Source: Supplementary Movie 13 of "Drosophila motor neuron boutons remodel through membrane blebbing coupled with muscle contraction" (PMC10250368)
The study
The authors film nerve terminals on muscles of dissected third-instar Drosophila larvae to learn how motor neurons add new synaptic boutons (round swellings of the axon), and test the roles of actin, myosin II and muscle contraction.

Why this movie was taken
It is a control for photobleaching (FRAP) experiments that use Lifeact as an F-actin reporter. Neurons express two probes together under NSyb-Gal4: Lifeact-Ruby, which labels F-actin (left panel), and Actin5C-GFP, an actin monomer that can be incorporated into filaments (right panel). Both panels show the same bouton region, in grey here although the caption says magenta and green. The circle marks the region to be bleached (488 nm laser; about 4 µm across if the standard settings were used). The methods give five images before bleaching, then 300 s of imaging. The printed clock, presumably min:s, runs from 00:00 to 05:37 over 228 frames, about 1.5 s apart (methods say 1 s). No scale bar; no drug or stimulation is stated.

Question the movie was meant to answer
How does the fluorescence of each actin reporter in the circled bouton change over time after bleaching, and how do the two compare?

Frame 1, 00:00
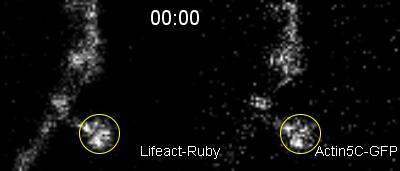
A motor neuron terminal lies on the larval muscle as a branch of axon that swells into boutons, the sites where it releases transmitter. Inside each bouton, actin monomers join and leave filaments continually, and this network helps shape the membrane and organise vesicle traffic. The two probes report it differently: Lifeact-Ruby binds filaments reversibly, and in other work leaves them in under a second (PMC7842966), though it also binds monomer (PMC7717565). Actin5C-GFP can be built into filaments and also exists as free monomer. Bleaching the circled bouton will therefore test how fast each is replaced. Lifeact return would reflect probe binding and diffusion, while Actin5C-GFP return would also depend on filament turnover and on monomer supply from the axon.

The bouton is presumably still unbleached, since both probes are bright in it, brighter than in most of the neighbouring axon. Their signal is patchy in both panels, which suggests locally concentrated F-actin, although single-frame noise adds to the grain. The bouton sits to the side of the main branch, joined by a faint, thin neck that is probably the route for any fresh probe. In the axon continuing beyond this junction, Lifeact-Ruby is about half as bright as in the larger axon swelling, but Actin5C-GFP only about a fifth, so the two reporters do not label the terminal identically.

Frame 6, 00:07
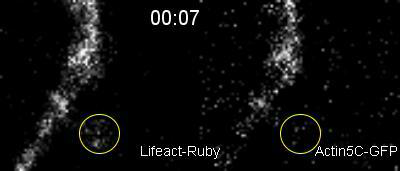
The laser has now destroyed most of the fluorescence in the circled bouton, which presumably still holds its actin, now carrying dark probes. For the first 5 s both reporters held steady there, confirming an unbleached baseline. The finest grain changed from image to image, but a coarser pattern repeated and was shared by both probes: a concentration where the neck enters the bouton, and another toward its far end. Agreement between two separately detected probes argues against noise and is consistent with local F-actin enrichment, though a thicker part of the bouton would also brighten both.

By 00:07 Actin5C-GFP is almost at background, about 6% of its starting level, while about 20% of the Lifeact-Ruby signal remains. Ruby absorbs 488 nm light less well than GFP, so this may be incomplete bleaching, but Lifeact could also have begun to return; one image cannot separate these. The neck has dimmed with the bouton, either caught by the beam or because its mobile probe mixed with the bleached pool. The parent axon remains bright, leaving a nearby supply of fluorescent probe.

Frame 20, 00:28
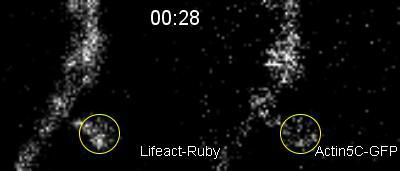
The bouton is refilling with fluorescent probe from the axon, and Lifeact-Ruby is ahead. Bleached molecules generally stay dark, so most new signal must be intact probe arriving through the neck. By 00:10 Lifeact-Ruby has already risen in bouton and neck, and by 00:28 it reaches about 60% of its starting level. This favours rapid return over residual signal alone, although Ruby began less bleached and some may be recovering from a reversible dark state. Its concentration where the neck enters reappears at the same place as before bleaching, as expected if filaments persisted there and fresh Lifeact rebound them.

Actin5C-GFP climbs from near background to a dim, grainy signal throughout the bouton, about a third of its starting level, and is also detectable in the neck at 00:28. This early return probably includes diffusing monomer as well as subunits newly added to filaments; intensity alone cannot separate them.

The larger axon swelling stays bright in both channels, so the wider supply is not visibly depleted. The small swelling where the neck meets the axon does lose signal, about a third of its Actin5C-GFP and somewhat less Lifeact-Ruby. Bleached molecules leaving the bouton could be diluting the intact pool there, though fading of a local actin patch would look alike.

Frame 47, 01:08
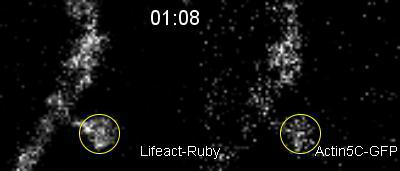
The bouton keeps importing intact probe, and the two reporters have now clearly separated. Lifeact-Ruby fills most of the bouton by 01:08, at about 80% of its starting level, with most of the gain by about 00:54. The neck shows as a continuous bridge to the axon at 00:47, supporting it as the supply route. Lifeact leaves filaments in under a second in other work (PMC7842966), so a return lasting tens of seconds is probably limited by passage through this neck, slowed further if the probe rebinds along the way, rather than by a single unbinding step.

Actin5C-GFP stays dim and flickering until about 00:47, then is modestly brighter from 00:54, reaching about 60% by 01:08. Its larger size should slow diffusion only slightly, so the lag probably also reflects bleached subunits held in filaments until they turn over. Deeper initial bleaching of GFP could exaggerate the gap. As signal returns, both probes are again strongest toward the bouton's far end, as before bleaching, which suggests that filaments there outlasted the bleach.

The axon swelling at the neck junction stays depleted through 01:08, with Actin5C-GFP down by more than 40% and Lifeact-Ruby by about a quarter from the start. The larger swelling farther along has not dimmed, so whole-field imaging bleaching is an unlikely cause; exchange with the bleached bouton, loss of a local actin patch or a local focus change remain possible.

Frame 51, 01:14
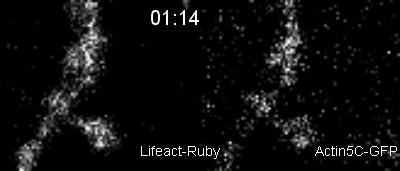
The bouton appears to be in the slower part of its refilling: over these 6 s neither reporter changes beyond its image-to-image flicker. Lifeact-Ruby stays close to its level in the neighbouring axon and remains continuous through the neck. This is consistent with its mobile pool having largely re-equilibrated, with probe still binding and leaving filaments at little net gain.

Actin5C-GFP is still the dimmer of the two relative to its own axon, and relative to Lifeact-Ruby in the same bouton it stands at only about 70% of the starting balance. It can be followed as a faint trail from the axon into the bouton in most images, which strengthens the case for the neck as a supply route for actin too. Its brighter spot at the bouton's far end at 01:14 lies where both probes were already concentrated over the preceding half minute, so it is probably a recurring site rather than a new assembly event; the GFP is too noisy over these few images to show it continuously.

Both probes begin to strengthen in the axon at the neck junction from 01:11 to 01:14. Its weakness over the previous half minute was present in both, so it is unlikely to have been noise, and this may be the start of its refilling or the return of a local actin patch.

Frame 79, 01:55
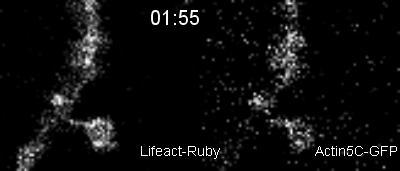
The bouton keeps exchanging its actin while Lifeact-Ruby has nearly levelled off. Lifeact-Ruby gains only slightly over these 40 s, as expected once most of its mobile pool has re-equilibrated. Actin5C-GFP rises further, to about two thirds of its starting level, and closes part of the gap to Lifeact-Ruby in the same bouton despite its image-to-image patchiness. This slower rise fits bleached subunits leaving filaments as intact actin is added. Both probes are still usually brighter toward the bouton's far end than in the middle, so that concentration lasts at least a minute and is more likely a real feature, such as local F-actin or a thicker part of the bouton, than noise.

In the unbleached axon swelling beside the neck, both probes gather into a compact spot from about 01:27, at the place where a similar spot stood before bleaching; it flickers but is distinct again at 01:55. Two probes meeting at one place on several occasions argues against noise and suggests a local F-actin patch that weakened and returned. Presynaptic patches at this synapse last about 16 to 48 s on average, depending on sampling, with GFP-actin and Lifeact-Ruby giving similar values (PMC8321554). Local crowding of the axoplasm or a focus shift could also brighten both.

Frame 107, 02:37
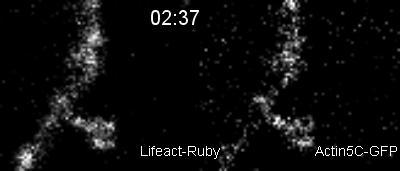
The bouton's Actin5C-GFP has now nearly caught up with its own axon, so much of its labelled actin has probably been exchanged. By 02:24 to 02:37 GFP in the bouton is about as bright as in the larger axon swelling, at roughly three quarters of its own starting level, while Lifeact-Ruby shows no clear net gain. Relative to Lifeact-Ruby in the same bouton, which cancels most changes of focus or shape, GFP is back to about 85% of the starting balance. That slower approach fits bleached subunits leaving filaments and being replaced, though slow monomer supply through the neck could contribute. A small slowly exchanging fraction cannot be excluded.

The neck itself gains signal: from about 02:05 both probes strengthen there together, to roughly one and a half times their earlier level by 02:24 to 02:37, brightest at the axonal end. F-actin may be accumulating there, but a wider neck or a shift into focus would also brighten both probes.

Over the same period the spot in the axon swelling beside the neck fades in both probes, though it still shows at 02:24. Signal falls there while the neck brightens, which could be actin redistributing or a slight tilt of the preparation. Inside the bouton, the far-end concentration stays brighter than the middle in both probes.

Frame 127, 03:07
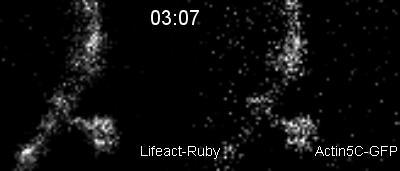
The bouton now seems close to exchange balance: Actin5C-GFP rises a little further, but Lifeact-Ruby in the same bouton rises with it, so the balance between them has almost stopped changing, at about nine tenths of its starting value. This supports the catch-up seen at 02:37, so most of the labelled actin appears exchangeable within about three minutes, although a small stable pool could still be hidden. Both probes now also exceed their level in the larger axon swelling, which is slowly dimming. A gain shared by both is not extra exchange; more actin in the bouton, or a change of focus or shape, would produce it.

The probes also take on a clearer arrangement, strongest along the neck-side edge and at the far end with a dimmer middle, in most images of this interval. F-actin beneath the membrane or organelles filling the centre could both give this pattern.

The neck starts to lose its extra signal. Both probes are bright there until about 02:56 and then weaken, though by 03:07 the neck remains brighter on average than before bleaching. A transient F-actin patch could be dispersing, but a small focus or tissue shift would explain it too.

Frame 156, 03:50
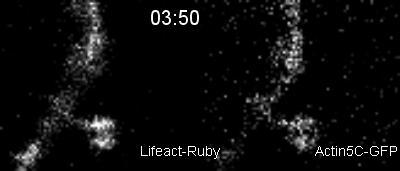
The bouton has settled in exchange but not in content: both probes keep gaining against the axon beside it. The balance of Actin5C-GFP to Lifeact-Ruby stays level at about nine tenths of its value before bleaching, so exchange of intact and bleached molecules is probably near balance and at most a small slow pool remains. Because both probes brighten together, actin may be accumulating in the bouton, or the bouton may be moving into focus.

The internal pattern persists. Throughout 03:07 to 03:50 both probes are stronger along the neck-side edge and at the far edge than in the middle, by about one and a half times, most clearly as a Lifeact-Ruby rim at 03:21. Its persistence for over 40 s in two separately detected probes rules out image noise. This suggests F-actin enriched beneath the membrane, where it could support bouton shape, but organelles or vesicles excluding both probes from the centre could look similar. The edge where the neck enters was also bright before bleaching, and so was the far end, consistent with lasting sites of filaments.

The neck fades steadily in both probes, apart from brief flickers such as 03:14, and ends slightly dimmer than before bleaching. The axon swelling at its base dims too. Signal leaving neck and junction as the bouton brightens would fit actin moving in, or a tilt of the tissue.

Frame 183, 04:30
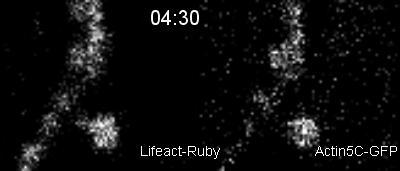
The bouton rounds up and becomes the brightest part of the terminal near the neck. Both probes reach or slightly pass their levels before bleaching, while the larger axon swelling is dimmer than at the start and the swelling at the neck junction has fallen to less than half. The balance of Actin5C-GFP to Lifeact-Ruby does not change, so this is not further recovery of bleached actin. Actin could be accumulating in the bouton; in dendritic spines, bleaching itself can be followed by enlargement and an overshoot of actin signal (PMC4122166). A focus or tissue shift that favours the bouton is at least as likely, because the neck thins in both probes as the bouton rounds up. Actin5C-GFP looks especially bright at 04:30, but that is within its flicker.

Lifeact-Ruby and Actin5C-GFP both keep their band along the neck-side edge in nearly every image. The far-end concentration becomes less distinct as the middle fills, so the bouton looks more even from 04:16 to 04:30. A lasting neck-side site of filaments is therefore better supported than a complete rim.

In the larger axon swelling, a compact spot builds up in both probes from about 04:10 and is clear by 04:30, where a similar spot stood before bleaching. That is consistent with a local actin patch forming again.

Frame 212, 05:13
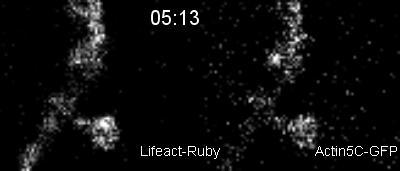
The bouton remains near exchange balance five minutes after bleaching, so replacement of bleached molecules by intact ones is probably close to complete in both pools. Actin5C-GFP drops from its 04:30 high to its earlier level by 04:37, so that peak was a fluctuation, not further recovery. Both probes then slip slightly together, which suggests focus, imaging bleaching or a small loss of actin rather than a change in exchange.

Lifeact-Ruby is uneven inside the bouton, and Actin5C-GFP shares the pattern: both stay stronger along the neck-side edge than in the middle in most images. At 04:51 and 05:13 Lifeact-Ruby also appears to surround a dimmer interior, but the far edge is now only slightly brighter than the middle, so a complete cortical rim is not established.

The neck still links bouton and axon, now as a thin bridge with less of either probe than before bleaching. Its probes vary separately from image to image, as when Lifeact forms a spot at 05:05 while GFP is faint, which so few molecules could produce by noise.

In the larger axon swelling, both probes hold a compact spot from 04:30 through about 05:10, with GFP especially bright at 05:13. A patch lasting some 40 s in both reporters fits the range of actin patch durations known at this synapse (PMC8321554).

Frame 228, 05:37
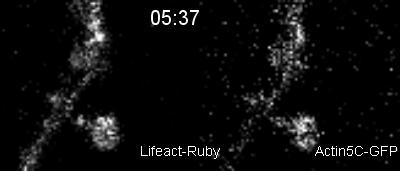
The bouton ends the recording close to exchange balance and carries both probes at roughly their starting level, with no net gain since 05:13. It is now brighter than the axon, about 1.4 to 1.5 times the larger swelling and more than twice the swelling at the neck junction, because the axon has dimmed. Overall, Lifeact-Ruby regained half its starting signal about 12 s after the bleach and three quarters within about 40 s, whereas Actin5C-GFP took about 45 s and two and a half minutes. The difference fits rapid Lifeact rebinding versus actin that must also turn over in filaments, although GFP's deeper bleaching and monomer supply may contribute. Most labelled actin therefore seems exchangeable; relative to Lifeact, GFP ended at about 90 to 95%, so any stable pool is small and within the noise.

Both probes still favour the neck-side edge of the bouton in every image, while the far edge no longer stands out, so one lasting site is supported rather than a full cortical rim. A small spot grows in the neck in both probes, clearest at 05:29 and 05:37. This could be a local F-actin patch, or simply a wider part of the neck. The compact spot in the larger axon swelling fades gradually in both probes after 05:13, so that patch lasted about a minute.

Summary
A motor neuron supplies its boutons with actin through the axon, and inside each bouton subunits join and leave filaments. Lifeact-Ruby binds filaments reversibly, while Actin5C-GFP can be built into them. Both probes stayed bright in the circled bouton through the first seconds. By 00:07 bleaching had left about 6% of the Actin5C-GFP and 20% of the Lifeact-Ruby; the neck dimmed too, but the parent axon stayed bright.

Intact probe then refilled the bouton, probably through the neck. Lifeact-Ruby passed half its starting level at about 00:19 and reached about 80% by 01:08. Actin5C-GFP passed half at about 00:50 and three quarters at about 02:40. From roughly 03:10 the balance between the probes stayed level at 90 to 95% of its starting value, as expected near exchange balance. The signal itself did not plateau: until about 04:30 both probes rose together in the bouton, while the axon dimmed and the neck first brightened (02:05 to 02:56) and then thinned. Within the bouton both probes shared a lasting pattern, strong along the neck-side edge from about 03:00 to the end and at the far end until about 04:10.

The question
Largely answered for this bouton. Both reporters recover, Lifeact-Ruby first: half its starting signal returns about 12 s after the bleach, against about 45 s for Actin5C-GFP. Measured from each probe's own depth of bleaching the gap narrows to roughly 15 against 40 s but does not close. In the companion movie of Lifeact-GFP, bleached almost to background, control boutons regain half in roughly 15 to 20 s, so the fluorophore is unlikely to explain the difference. Lifeact also returns there, more slowly, after the filament-stabilising drug jasplakinolide. Lifeact recovery therefore probably reports rebinding and delivery more than filament turnover. These times come from one noisy bouton that changes shape or focus. A stable actin pool of up to about a tenth cannot be excluded, and free monomer entry and filament incorporation remain unseparated.

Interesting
1. The neck may limit exchange. Lifeact took tens of seconds to return, though it unbinds in under a second in other work (PMC7842966), and the swelling at the neck's base dimmed in both probes as the bouton refilled, as if diluted by bleached molecules. Moderately sure. Bleach half a bouton versus a whole one, or compare neck widths, with free GFP as a diffusion control.

2. The probes label the terminal unequally. Before bleaching, the axon beyond the junction had about half the Lifeact-Ruby of the larger axon swelling but only about a fifth of the Actin5C-GFP. GFP-actin may enter some filaments poorly there, or Lifeact may add monomer-bound signal. Sure of the difference, unsure of the cause. Compare phalloidin staining and endogenously tagged actin.

3. The bouton may gain actin and reshape after bleaching. By 04:30 both probes were about 1.3 to 1.5 times as bright, relative to the larger axon swelling, as before bleaching, and the bouton was rounder on a thinner neck. Dendritic spines can enlarge and overshoot after bleaching (PMC4122166). Here a focus or tissue shift could do the same: the bouton moved roughly 0.5 µm and the larger part of the axon about 0.3 to 0.4 µm the same way, assuming the 4 µm circle. Low confidence. Image z-stacks with a membrane marker and a muscle landmark, in bleached and unbleached boutons.

